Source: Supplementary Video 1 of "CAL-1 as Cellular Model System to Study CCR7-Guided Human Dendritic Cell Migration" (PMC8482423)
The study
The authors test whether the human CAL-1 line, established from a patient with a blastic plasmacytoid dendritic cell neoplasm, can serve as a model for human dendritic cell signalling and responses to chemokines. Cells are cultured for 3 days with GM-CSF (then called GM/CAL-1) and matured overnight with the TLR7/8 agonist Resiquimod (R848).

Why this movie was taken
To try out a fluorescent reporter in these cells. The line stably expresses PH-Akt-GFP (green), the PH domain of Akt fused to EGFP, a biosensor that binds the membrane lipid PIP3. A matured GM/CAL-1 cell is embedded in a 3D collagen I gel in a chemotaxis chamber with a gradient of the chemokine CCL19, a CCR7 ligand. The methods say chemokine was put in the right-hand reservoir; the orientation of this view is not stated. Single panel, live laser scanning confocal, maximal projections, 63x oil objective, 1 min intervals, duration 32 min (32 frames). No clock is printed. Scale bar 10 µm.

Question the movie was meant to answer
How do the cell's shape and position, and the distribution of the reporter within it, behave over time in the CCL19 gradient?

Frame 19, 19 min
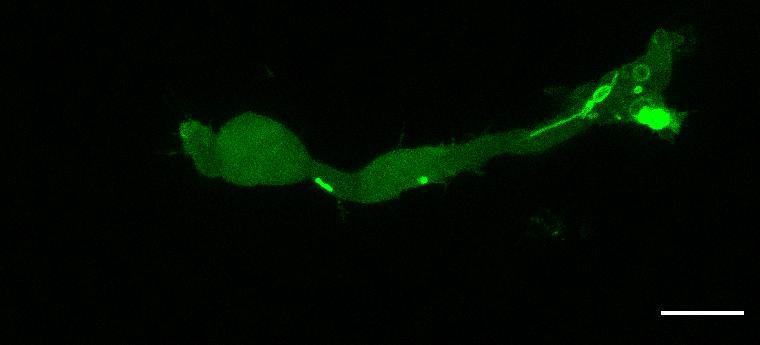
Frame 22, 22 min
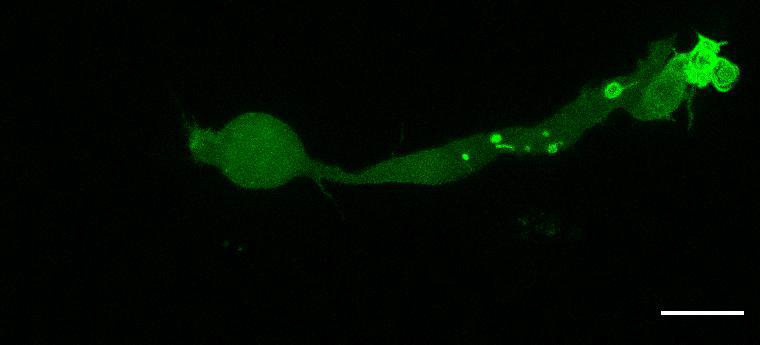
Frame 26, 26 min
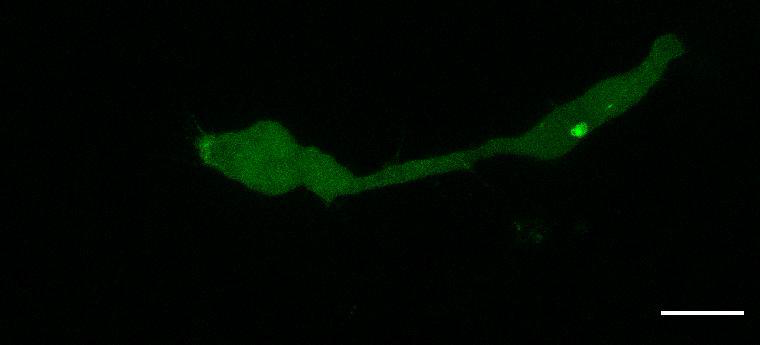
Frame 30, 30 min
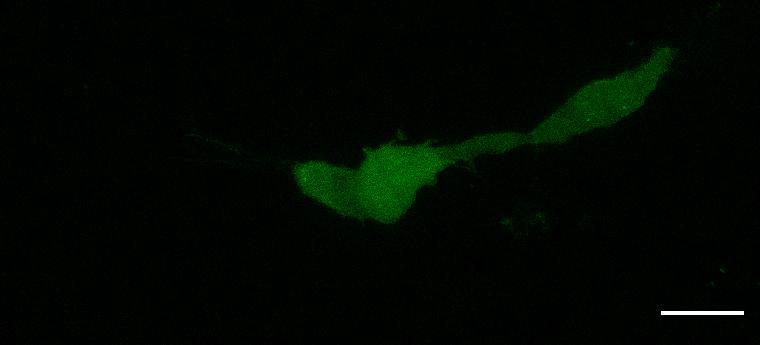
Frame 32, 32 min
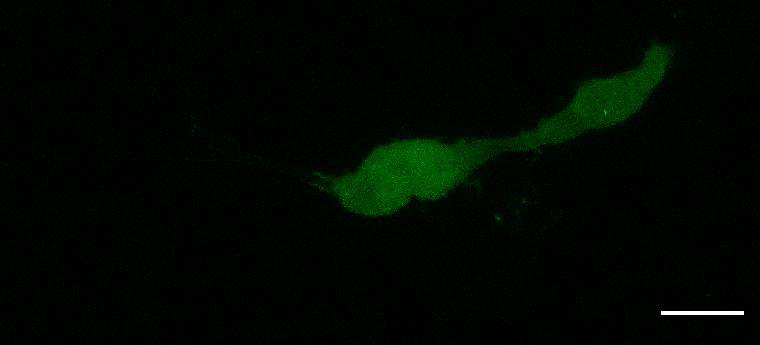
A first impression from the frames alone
A cytoplasmic swelling travels along the arm toward the tip before and during body hauling, carrying a bright compartment for part of the way. Seen: at 19-22 min the middle of the arm is swollen just ahead of the thinned neck. The widest point then shifts distally each minute (about 23, 24, 25, 26 min) and by 28-32 min lies just behind the tip. A thin mid-arm is left behind it, and at 25 min a sharp constriction separates it from a proximal swelling. Overall it moves roughly 20 µm, while the tip retreats or holds. From 23 to 26 min a bright PH-Akt-GFP compartment moves about 10 µm toward the tip with the swelling, then drifts back a few µm as the swelling continues. The notes mention the thinning arm but not a travelling bolus. Inference: a peristaltic contraction or pressure wave may push cytoplasm forward ahead of the main body, and it could carry vesicles passively rather than by motors. Alternatives are the arm rounding up between fixed collagen constrictions, or tip retraction refilling the distal arm.

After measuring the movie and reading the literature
An arm's widest point shifts towards its tip
In one migrating dendritic-like cell, the widest point of the long front arm shifts about 20 µm towards the tip in about 7 minutes, but closer inspection suggests that neighbouring swellings take over from one another as the arm thins, rather than one packet of cytoplasm travelling.

Tests that went against the claim come first. The claim is that one swelling travels down the arm of this dendritic-like cell, pushed as a wave, with a vesicle in tow. It rests on one event in one of one cell.

If a single swelling travelled, fixed places along the arm should become widest in order. One of four thresholds shows that (rho 0.53, p=0.018); three do not, partly because ruffles and the arriving body interfere. A single swelling should leave nothing behind. At frame 25 a hump remains at 13 µm, behind a 1.7 µm neck, and a second lies at 30 µm. In the close-up of frames 21-23 two humps sit side by side before the widest point passes from one to the other. The brighter signal of the first hump stays behind a step at 16-18 µm, and at frame 25 the distal hump is wider yet dimmer; fixed shading could also give such a step. Of two spots near the future neck, one moved 5.4 µm forward and the other 2.2 µm back in the same minute.

What remains is real. The widest point shifts from 9.9 to 31.0 µm in frames 19-26 at all four thresholds and with unbiased and backward tracking. Debris in the gel moves at most about 1 µm in frames 21-28. The compartment moves 10.5 µm forward and 3.4 µm back, as the reader said. The body begins to move at about frames 25-27.

My reading (about 60%) is a relay: neighbouring swellings are widest in turn as the arm thins from the neck outward, pinches near 20 µm and leaves a distal sac. One measurement pulls the other way: estimated distal volume rises 21-30% from frame 25 to 27 at four of four thresholds, though from frame 24 to 27 it is flat at two and up 7-20% at two. A flat arm rounding up would do this, as would a short forward squeeze, and the second hump does shift about 10 µm. So local inflow is open; a travelling bolus is unlikely (12%). Contraction, pressure, collagen pores and passive carriage are all untested.

The paper's text and Figures 4 and 5 do not describe this; Figure 5B shows another cell with several swellings in one still. The nearest known structure is the swelling in the leading process of neurons. What is left as new is a tipward succession of swellings in one leukocyte arm, a modest lead that needs faster movies of more cells.

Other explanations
1. One cytoplasmic bolus pushed tipward by a peristaltic or pressure wave, vesicle carried passively (the reader's reading): 12%. For: continuous-looking maximum (4 of 4 thresholds), spot A +10.5 µm, distal volume rise f25-27. Against: humps coexist, remnant stays behind, brightness stays behind, spot B goes back, 3 of 4 ordering tests fail, spot A retreats 3.4 µm while the sac stands still.
2. Short, local forward squeeze from the pinch, f23-26 only, on top of the relay: 13%. For: spots part, second hump shifts about 10 µm, distal volume rises f25-27. Against: distal volume flat or only modestly up f24-27; two spots only.
3. Wholly standing bulges between fixed collagen pores: 8%. For: pauses at 17, 30 and 37 µm, pre-existing shoulder. Against: second hump changes position, zero-lag correlation near 0 at f23-24. Collagen not seen.
4. Tilt, flattening or projection: 5%. Cannot be excluded for volumes; does not explain the separating spots.
5. Nucleus or large organelle: 2%. The first hump thins to a spindle rather than keeping its outline.
Drift, duplicates and threshold: unlikely causes. Frames all differ; debris registration moves at most about 1 µm in f21-28 (r 0.73-0.94). This corrects my earlier debris centroid, which wandered up to 1.8 µm in y.

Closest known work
Nearest: PMC5532600 (opened), review of the cytoplasmic dilation/swelling in the leading process of migrating neurons, which precedes nuclear movement; it says this is not found in other migrating cell types. Same: a swelling in a leading arm before the body advances. Differs: in neurons the nucleus enters it; here successive swellings end near the tip and the body has not reached them.
PMC12307229 (opened): dendritic cells' central actin pool dilates a path ahead of the nucleus. Same cell type; no bulge shifting along an arm in the passages read.
PMC7265309 (opened): microtubule- and RhoA-controlled retraction of dendritic cell protrusions. Fits local contraction and tip withdrawal; no swelling relay in passages read.
PMC12148041 (opened): rearward actomyosin waves deform swimming fly fat body cells; opposite direction, no arm.
PMC6391022 (opened): blebs fill by redistribution at constant cell volume; blebs, not arms.
PMC3305346 (abstract only): rearward curvature waves in Dictyostelium, about 35 µm/min.
LEFT AS NEW: only the tipward succession of swellings in one leukocyte arm before hauling.

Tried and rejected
My first reading, a true tipward travel of one swelling in frames 19-26, was withdrawn after the close-up, brightness profile and shuffle test. Global peak listing was dominated by ruffles. Per-frame paths took in the ruffle at f22. Volumes before f24 are inflated by ruffle sheets. Debris centroid replaced by registration. The two-level brightness fit at f21 captured bright distal structures and is discarded. Frames 1-18 were looked at by eye for an earlier event; ruffling prevents a fair test. Not possible here: other cells, neutral dye, collagen, myosin, z stack, faster sampling.

